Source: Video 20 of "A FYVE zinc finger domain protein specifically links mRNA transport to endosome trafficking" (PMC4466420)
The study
The authors ask how mRNAs and their binding proteins are connected to endosomes in fungal hyphae, and test the role of Upa1, a protein with a lipid-binding FYVE domain, using deletion strains, binding assays and live imaging.

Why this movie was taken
It shows the RNA live-imaging reporter in a strain with upa1 intact, for later comparison with an upa1 deletion. The hypha (AB33 strain, hyphal growth induced by a nitrogen source switch) expresses septin cdc3 mRNA carrying 16 boxB hairpins, and a λN peptide that binds these hairpins, fused to triple Gfp and a nuclear localisation signal. Unbound reporter is directed to the nucleus to lower cytoplasmic background. One panel, a hyphal tip region; fluorescence is shown inverted, so Gfp signal is dark. An arrowhead at the beginning marks the starting position of one particle. Exposure 150 ms per frame; printed clock in seconds, 0 to about 23 s. Scale bar 5 µm.

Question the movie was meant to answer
How do the labelled cdc3 mRNA particles behave over time in the hypha: do they change position, and if so how?

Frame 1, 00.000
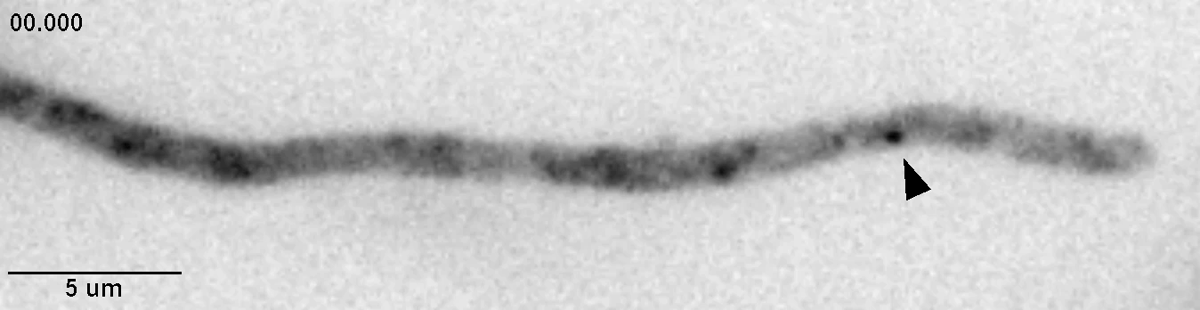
This hypha grows only at its tip, so it must distribute cargo along a tube many times longer than it is wide. Other work in U. maydis shows Rab5a-positive endosomes shuttling along microtubules, with kinesin-3 and dynein driving opposite directions. The RNA-binding protein Rrm4 rides on them with mRNAs such as cdc3, which encodes a septin and is thought to be translated during transport [PMC9249222, PMC4148197]. The study asks whether Upa1, whose FYVE domain binds endosomal lipid, helps connect Rrm4 and its mRNAs to these carriers. Here upa1 is intact, so this strain sets the reference behaviour.

Each cdc3 transcript can recruit many λN-Gfp3 reporters through its 16 boxB hairpins, so an mRNA-containing particle stands out as a compact focus. One such particle, marked by the arrowhead, lies about 7.5 µm behind the tip, and other, less distinct foci lie farther back. Reporter also fills the cytoplasm unevenly; this is probably unbound or dispersed protein that has escaped nuclear import, with the paler stretches perhaps reflecting organelles that exclude it. The broad dense patches cannot be assigned to nuclei or mRNA clusters without another marker. A single frame cannot tell whether the marked particle is anchored, diffusing or carried by motors; its displacement over the next seconds will.

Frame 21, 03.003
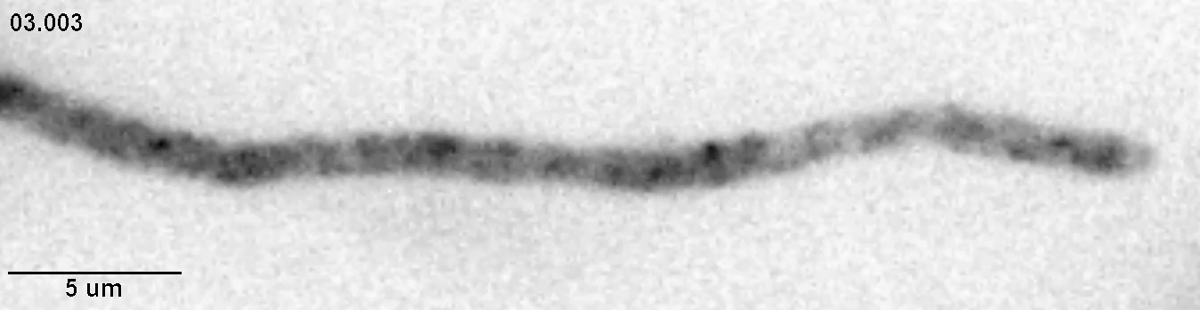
The marked cdc3 mRNA particle is carried to the growing tip and straight back, which rules out anchoring and makes free diffusion very unlikely. Its focus advances from about 7.5 to 0.7 µm behind the apex in 2.1 s, roughly 3 µm/s with no clear pause. Cytoplasmic flow should carry neighbours along, yet a focus 2.3 µm back, already there before the particle passes it, then shifts by no more than a few tenths of a micrometre until 2.7 s. Microtubules near the tip in U. maydis mostly point their plus ends toward the apex, so kinesin-3 pulling an Rrm4-bearing endosome is the probable driver, although neither is labelled here.

At the apex the particle turns within about 0.3 s. It then withdraws frame by frame, to 1.2 µm by 2.40 s and 2.6 µm by 3.00 s, about 2.4 µm/s, although it is fainter at the end. In other work, dynein gathered at microtubule plus ends captures arriving endosomes and reverses them [PMC4148197]; that is the probable cause. Because the labelled particle leaves again so soon, reaching the tip did not unload all of its mRNA; whether some transcripts stayed there cannot be told.

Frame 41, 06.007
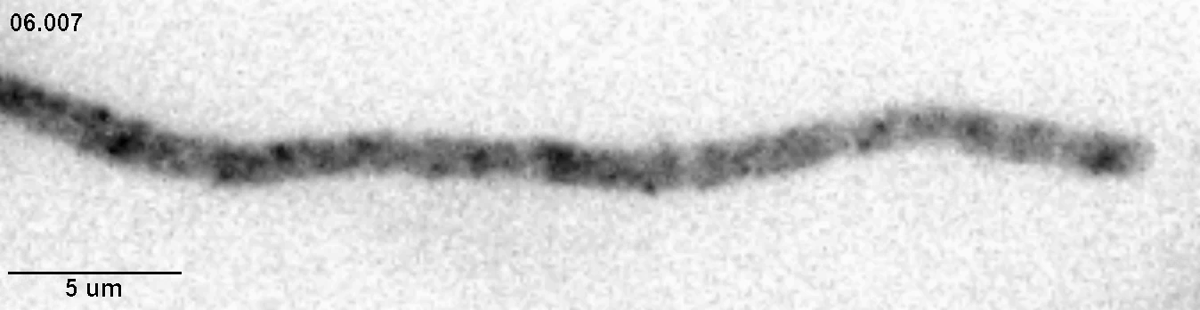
The same cdc3 mRNA particle keeps travelling away from the growing tip, so one particle has now made a full delivery and return. It can be followed from 2.6 µm behind the apex at 3.00 s to about 7.2 µm at 5.56 s, and more faintly to about 7.8 µm at 5.86 s. It stops for roughly 0.2–0.3 s near 2.9 µm and again near 5.6 µm, at 4.7–5.0 s, then runs on at about 2.7 µm/s. This stop-and-go run is too directed for diffusion; dynein pulling the carrier endosome toward microtubule minus ends is the probable cause.

A second particle moves rearward at the same time, from about 10.8 to 11.9 µm between 3.60 and 4.05 s, also near 2.5 µm/s, before it is lost. Meanwhile reporter about 1.2 µm from the apex becomes a focus from 4.2 s and stays within a few tenths of a micrometre, so particles move independently rather than with bulk flow.

The broad dense patches rearrange within about half a second, too quickly for nuclei; they are more likely shifting cytoplasmic reporter or blurred, overlapping particles.

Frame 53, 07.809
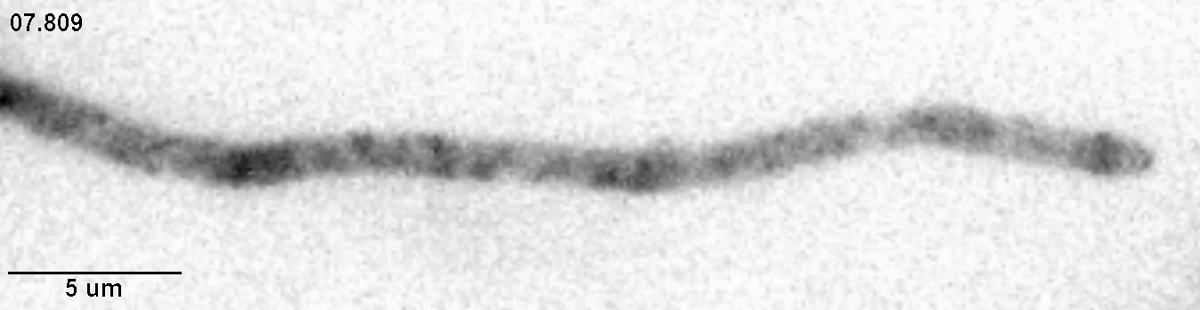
The returning cdc3 mRNA particle probably continues away from the tip, but fades. Faint foci lie near 8.8 µm behind the apex at 6.16 s, 9.4 µm at 6.46 s and 10.3 µm at 6.76 s, then stay near 10.4–10.9 µm until about 7.2 s. These steps fit its earlier 2.7 µm/s, followed by a slowing or pause, but each focus is weak and the match is tentative. After that nothing can be followed with confidence; it may have left the focal plane or merged with the cytoplasmic reporter.

A small focus at the hyphal edge, about 14.5 µm behind the apex, behaves differently. It stays within a few tenths of a micrometre until 6.9 s, and a focus lies within about 0.7 µm of that spot until 7.5 s. At run speed it would have covered several micrometres. If this is an mRNA particle, it is probably paused or held at the cortex while others travel, which again argues against bulk flow.

Reporter signal also recurs 1–1.5 µm behind the apex but weakens near 7.2 s, so one lingering particle cannot be told from successive arrivals. Dense patches farther back keep reshaping without net direction, so they give no evidence of transport.

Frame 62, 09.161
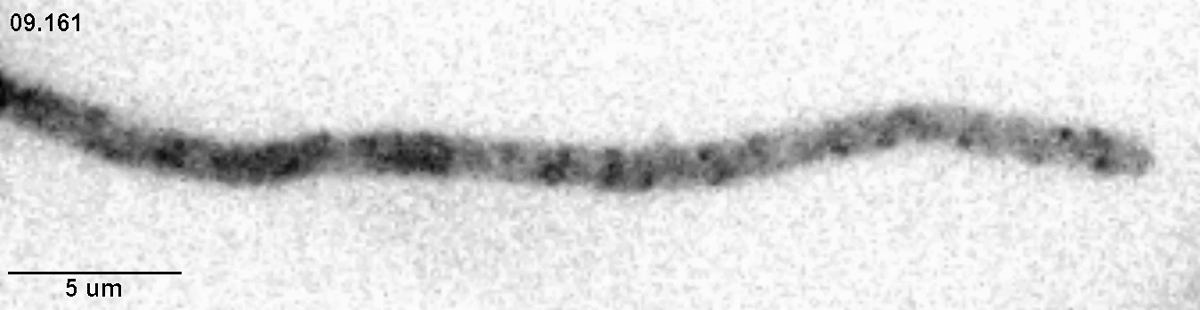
A cdc3 mRNA particle sets off toward the growing tip, the second delivery run of the movie. A focus about 10 µm behind the apex at 7.96–8.11 s moves to 9.4 µm by 8.26 s, 9.1 µm by 8.56 s and 8.4 µm by 8.86 s, and probably lies near 7.8 µm at 9.16 s. The pace is uneven but the direction is constant, nearly 2 µm/s on average, so motor transport is likelier than diffusion. The particle starts close to where the first one faded, so it may be that particle turned back; the faint signal in between cannot prove it, and it is called the second here. In U. maydis an endosome can reverse away from the tip by hopping with kinesin-3 to a microtubule of opposite polarity [PMC4148197].

Other reporter foci linger. Signal stays concentrated about 1.4 µm behind the apex until 8.41 s, breaks up by 8.71 s and returns by 8.86 s. Farther back, a focus recurs about 17.5 µm behind the apex from 8.26 to 9.16 s. Signal also returns at the hyphal edge, 14–15 µm back, strengthening the case for a lingering particle there, although successive occupants remain possible.

The many foci and darker rear patch at 9.16 s emerge together within 0.15 s, so they probably reflect a change in focus or image contrast rather than new mRNA assembly or coordinated transport.

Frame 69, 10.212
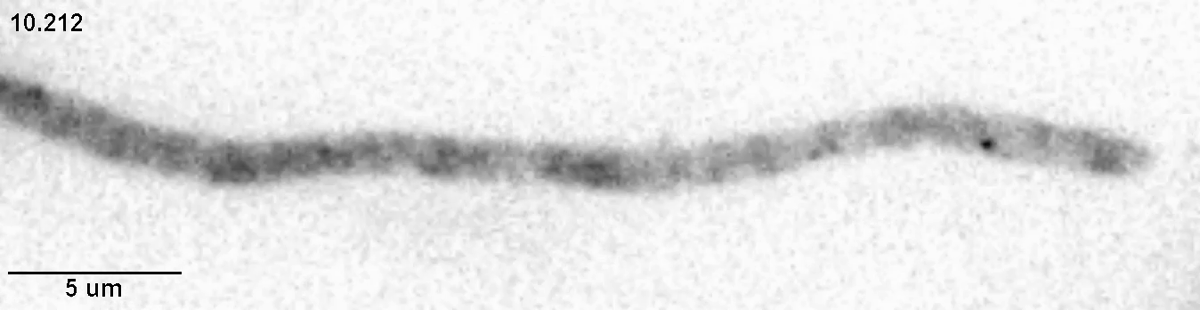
The second cdc3 mRNA particle keeps being carried toward the growing tip, so the first delivery run was not a one-off. Its focus becomes distinct at 9.46 s, about 6.7 µm behind the apex, on the path it has followed since about 8 s. It advances to about 4.7 µm by 10.21 s, though it is faint in some frames. That is 2 µm in 0.75 s, or roughly 2.7 µm/s, close to the first run. Kinesin-3 pulling an mRNA-bearing endosome along a microtubule is again the probable driver. Since the start near 10 µm it has covered more than 5 µm in one direction, far too directed for diffusion.

Meanwhile, a focus 1.5–2 µm from the apex shifts by only about half a micrometre until 9.91 s, then is lost, as if paused near the tip. Its small displacement beside the running particle again argues against bulk flow. The general paling at 10.21 s is too abrupt to be reporter loss and is probably a contrast change.

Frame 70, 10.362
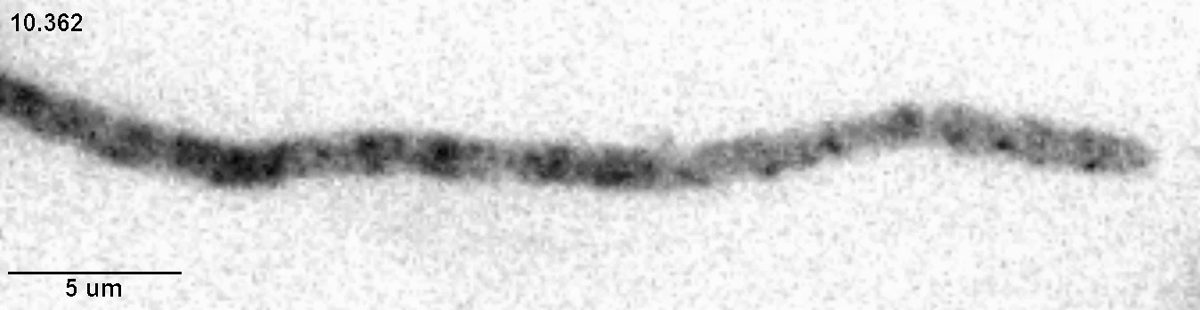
The second cdc3 mRNA particle probably continues toward the growing tip: its likely focus moves about 0.5 µm in this single 0.15 s step, to about 4.3 µm behind the apex. That is close to 3 µm/s, consistent with its earlier pace and with continued motor-driven transport, probably by kinesin-3. The focus is fainter against its surroundings, so the match rests on its position along the established path.

A focus reappears about 1.8 µm behind the apex, where an apparently paused particle was lost after 9.91 s; it may be the same particle back in focus or another one. A small focus about 9 µm back lies roughly 0.3 µm tipward of a faint spot in the previous frame, too little to establish a run.

The reporter signal darkens along the whole hypha at once, most conspicuously in the rear. This reverses the paling at 10.21 s and supports a contrast or focus change over mRNA accumulation.

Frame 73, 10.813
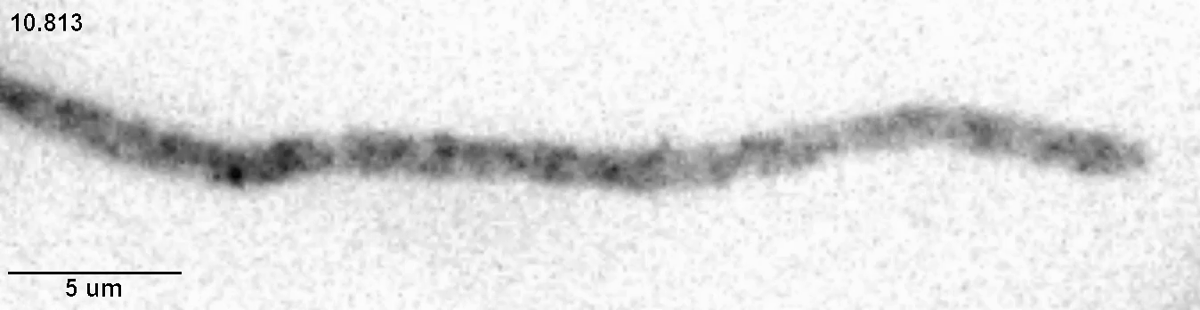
The second cdc3 mRNA particle keeps being carried toward the growing tip. Its focus is distinct again, at about 3.9 µm behind the apex at 10.51 s and 3.4 µm at 10.66 s. That is 0.9 µm in 0.3 s from its last position, still about 3 µm/s, which supports the earlier tentative match. Together with the earlier steps since 8 s, the run covers about 6.5 µm in 2.7 s, always toward the tip, as expected for processive transport, probably by kinesin-3.

By 10.81 s the particle is no longer distinct. Weak signal about 2.7 µm back lies where it should be, so it has probably kept moving, although a loss of focus hides it. A focus near 4.9 µm is too far back to be the same particle, since reaching it would need a reversal at about 10 µm/s.

Reporter 1.4–1.8 µm behind the apex stays nearly in place while the particle approaches, so the two move independently. Farther back, foci reshuffle without a traceable run.

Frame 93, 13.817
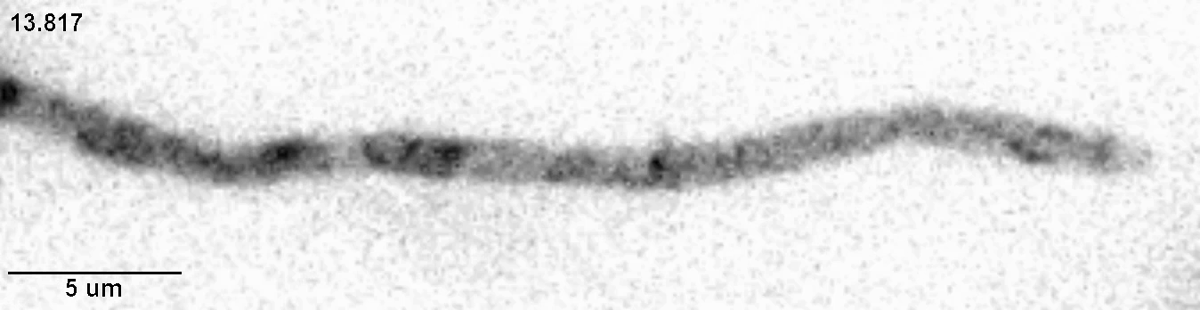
The second cdc3 mRNA particle reaches the growing tip, waits there and turns back, as the first one did. From 2.7 µm behind the apex its weak focus lies near 2.5 µm at 10.96 s and 1.6 µm at 11.26 s, reaches 0.8 µm at 11.56 s and is compact at 0.3–0.4 µm by 11.86 s. The faintest steps cross the reporter lingering near 1.5 µm, so the identity is probable rather than certain. The focus stays within about 0.3 µm until 12.46 s, a dwell of roughly 0.75 s, longer than the first turn. It then withdraws to 1.3 µm by 12.77 s and 2.9 µm by 13.37 s, about 2.5 µm/s. In other work, dynein gathered at microtubule plus ends near the tip captures arriving endosomes for return [PMC4148197]; that is the probable cause, and waiting for a dynein could explain a longer dwell.

Signal continues rearward after 13.37 s, but from 13.67 s a second focus lies beside it near 3.6 µm, and by 13.82 s the two blend into a diffuse patch, so the particle need not have slowed.

About 20 µm back, a focus recurs in place from 12.32 to 13.37 s, again unlike bulk flow.

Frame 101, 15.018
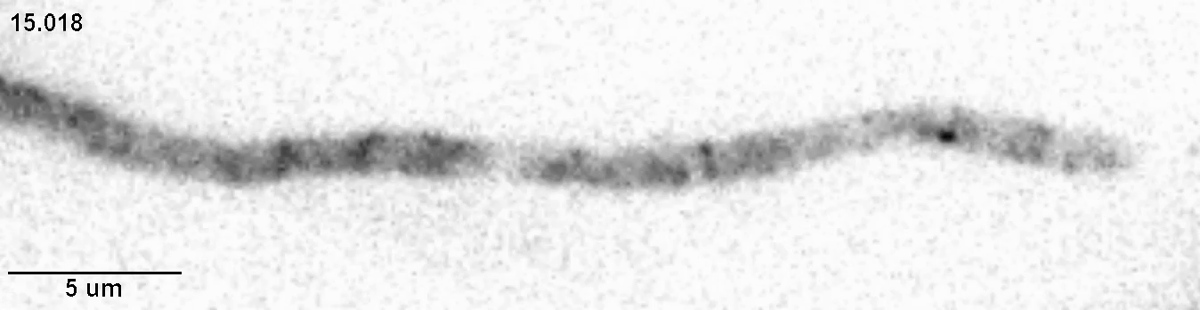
The cdc3 mRNA particle returning from the growing tip probably continues rearward, but more slowly. Two foci lie about 3.4 and 4.0 µm behind the apex at 13.97 s. The rear one retreats to about 4.9 µm by 14.27 s, near 2.6 µm/s, then covers only about 1 µm more by 15.02 s. Extending the earlier return leads to this focus, although its companion could also be that particle. Dynein moving the carrier endosome remains the probable cause; the slowing could reflect drag from crowded cytoplasm or opposing kinesin, and nothing here separates these.

The companion shifts by only about 0.3 µm until 14.42 s and is then lost, so neighbouring particles again move independently, not with bulk flow. The retreating focus looks sharper by 15.02 s, but better focus and the paler cytoplasm could explain that without added mRNA.

About 25 µm back, dense reporter stays in place until at least 14.57 s, then weakens with the general paling. The other foci farther back give no traceable run.

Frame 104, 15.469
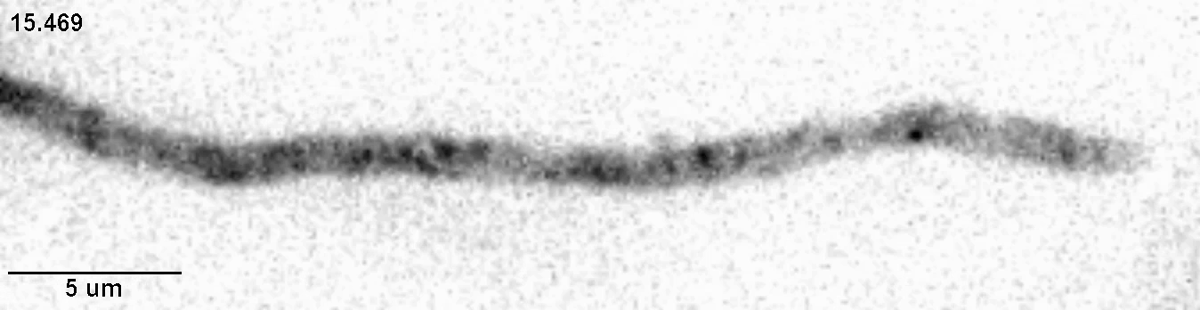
The returning cdc3 mRNA particle keeps moving away from the growing tip, so the earlier slowing was not the end of its run. Its compact focus withdraws at every recorded step, from about 5.9 to 6.8 µm behind the apex in 0.45 s. It averages 2 µm/s, faster than just before, but the pace is uneven: nearly 3 µm/s in the first step, then about 1.5 µm/s. The steady direction supports continued dynein-driven transport of the carrier endosome; the speed changes could reflect crowding or opposing kinesin. The particle hugs the inner side of the bend in the hypha, probably following a microtubule there.

A focus about 13 µm back is visible at 15.02 and 15.47 s but indistinct at 15.32 s, so it could be one lingering particle or two. A focus 2.4 µm from the apex at 15.47 s has no traceable origin. Farther back, the pale stretch partly fills as the reporter signal darkens generally, which gives no evidence of directed mRNA movement.

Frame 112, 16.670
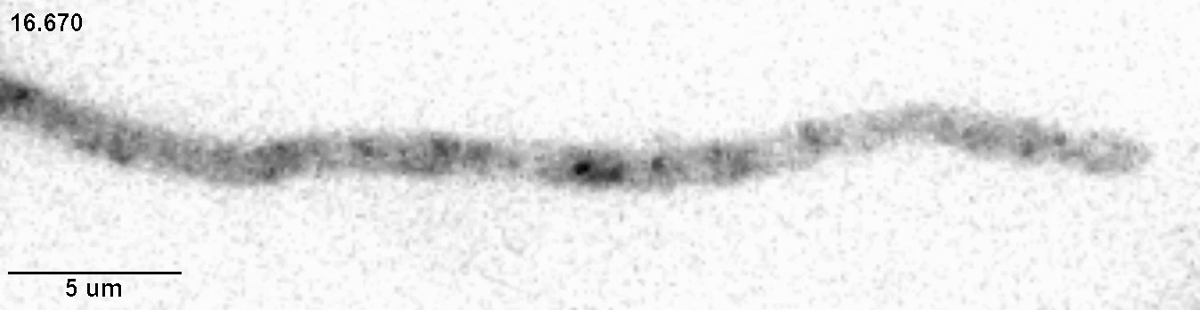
The returning cdc3 mRNA particle keeps travelling away from the growing tip, from about 6.8 to 9.6 µm behind the apex by 16.52 s. Its focus lies near 7.5 µm at 15.77 s, 7.9 µm at 15.92 s, 8.8 µm at 16.22 s and is compact again at 9.1 µm at 16.37 s, an average near 2.6 µm/s. The focus weakens and is nearly lost at 16.07 s, so continuity there rests on the steady path. By 16.67 s only a diffuse patch lies near 9.7 µm, so the particle has paused or left focus. The pattern fits dynein-driven transport.

Other reporter foci stay put beside this route. One remains about 12.6 µm back until 16.52 s, favouring a single lingering particle over two at the spot noted earlier. Another, about 16.5 µm back, moves less than half a micrometre from 16.22 s and becomes the most compact focus in the hypha. It may be a paused particle, or several close together. The rear patch fades with the general paling, so mRNA loss cannot be inferred.

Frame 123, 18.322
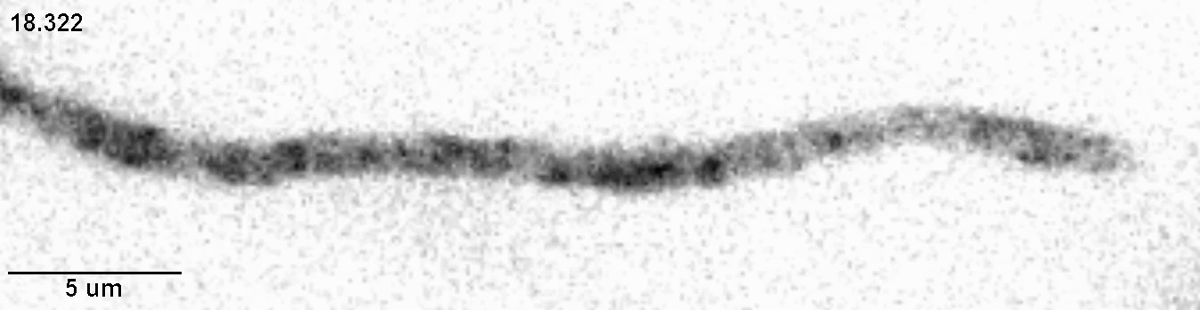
The returning cdc3 mRNA particle probably resumes its run away from the tip. After the diffuse patch near 9.7–9.8 µm behind the apex at 16.67–16.82 s and a faint spot near 10.2 µm at 17.12 s, a focus lies near 11.7 µm at 17.42 s and moves to 12.4 µm by 17.72 s, 13.3 µm by 18.02 s and 14.0 µm by 18.32 s. That is about 2.6 µm/s in one direction, the pace of the earlier return. The signal is weak throughout and the step between 17.1 and 17.4 s is the least certain, so another particle could have taken over there.

The most compact focus, about 16.5 µm behind the apex, is not fully parked: it creeps rearward by about 0.7 µm between 16.67 and 17.72 s, roughly 0.7 µm/s, about a quarter of run speed. Weak motor pulling against crowding or a tether could produce it, but diffusion could also cover this short distance. The focus is indistinct at 18.02 s, and the weak spot near its last position at 18.32 s is only a possible match.

Other foci recur with little net displacement about 5, 12.5 and 14 µm back, probably lingering particles, although successive occupants remain possible. Different mobility among neighbours again argues against bulk flow. Reporter darkens along much of the hypha at the end, so the dense patches there need not mean mRNA accumulation.

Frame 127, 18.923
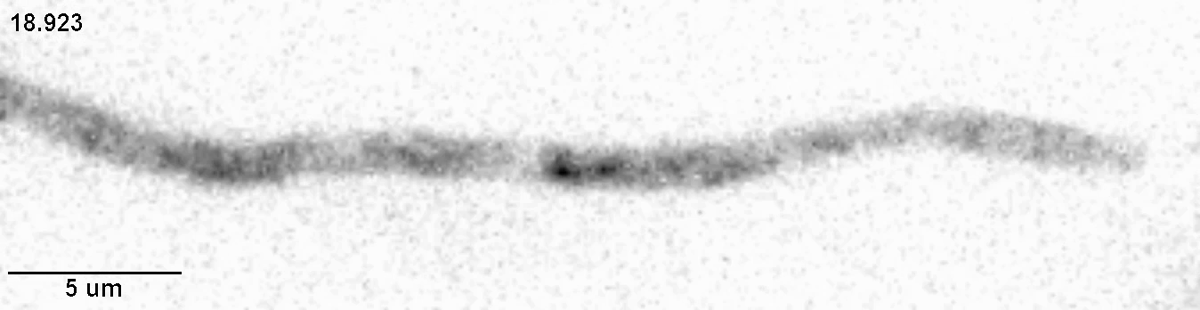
A cdc3 mRNA particle, probably the returning one, is still running away from the tip: its weak focus goes from about 14.0 µm behind the apex at 18.32 s to 15.3 µm at 18.77 s and 15.8 µm at 18.92 s, close to 3 µm/s. It crosses the lingering reporter near 14.5 µm without stopping, although the two signals cannot be separated there, so the match is probable only.

The slow focus ahead of it has stopped creeping rearward. A compact focus lies about 17 µm behind the apex at 18.92 s, essentially where the creeping particle was at 17.72 s. Signal near that spot at 18.32, 18.62 and 18.77 s varies by only a few tenths of a micrometre without steady direction. This strengthens the tentative match made at 18.32 s, although the focus is indistinct at 18.47 s and could have been replaced. It borders a paler stretch of cytoplasm; an organelle that excludes reporter might also hinder a carrier there, but nothing here tests that.

The focus about 12.5 µm back also recurs in place until 18.77 s, so some particles dwell between the faster runs. Reporter signal pales along most of the hypha by 18.92 s, so the marked focus need not have gained mRNA.

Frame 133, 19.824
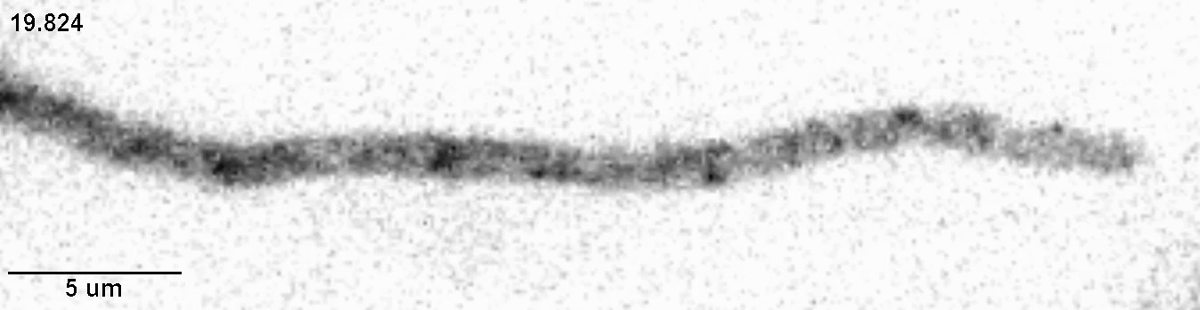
The returning cdc3 mRNA particle now runs past the slow focus, showing that transport and lingering coexist within about a micrometre. From about 15.8 µm behind the apex the runner moves rearward frame by frame, reaching about 17.7 µm by 19.82 s. It averages about 2.1 µm/s with no visible pause. Its start continues the weak path followed since 17.4 s, so it is probably the particle that left the tip at 12.5 s, although a separate one cannot be excluded. Such even, one-way steps argue against diffusion; dynein moving the carrier endosome is the probable cause. Along the mixed-polarity microtubule bundles described in U. maydis, kinesin-3 could also carry endosomes rearward this far from the tip [PMC4148197].

The slow particle keeps its place, about 17 µm back, at 19.07 s while the runner closes in, so bulk flow cannot explain the approach. The two signals then merge, and by 19.67 s only one compact focus remains distinct, beyond the slow particle's spot. The runner's steady pace suggests that it passed through, but the slow particle may have lost focus, been picked up, or exchanged places with it.

The runner is faint at 19.82 s as reporter darkens along the hypha, so this does not show mRNA loss.

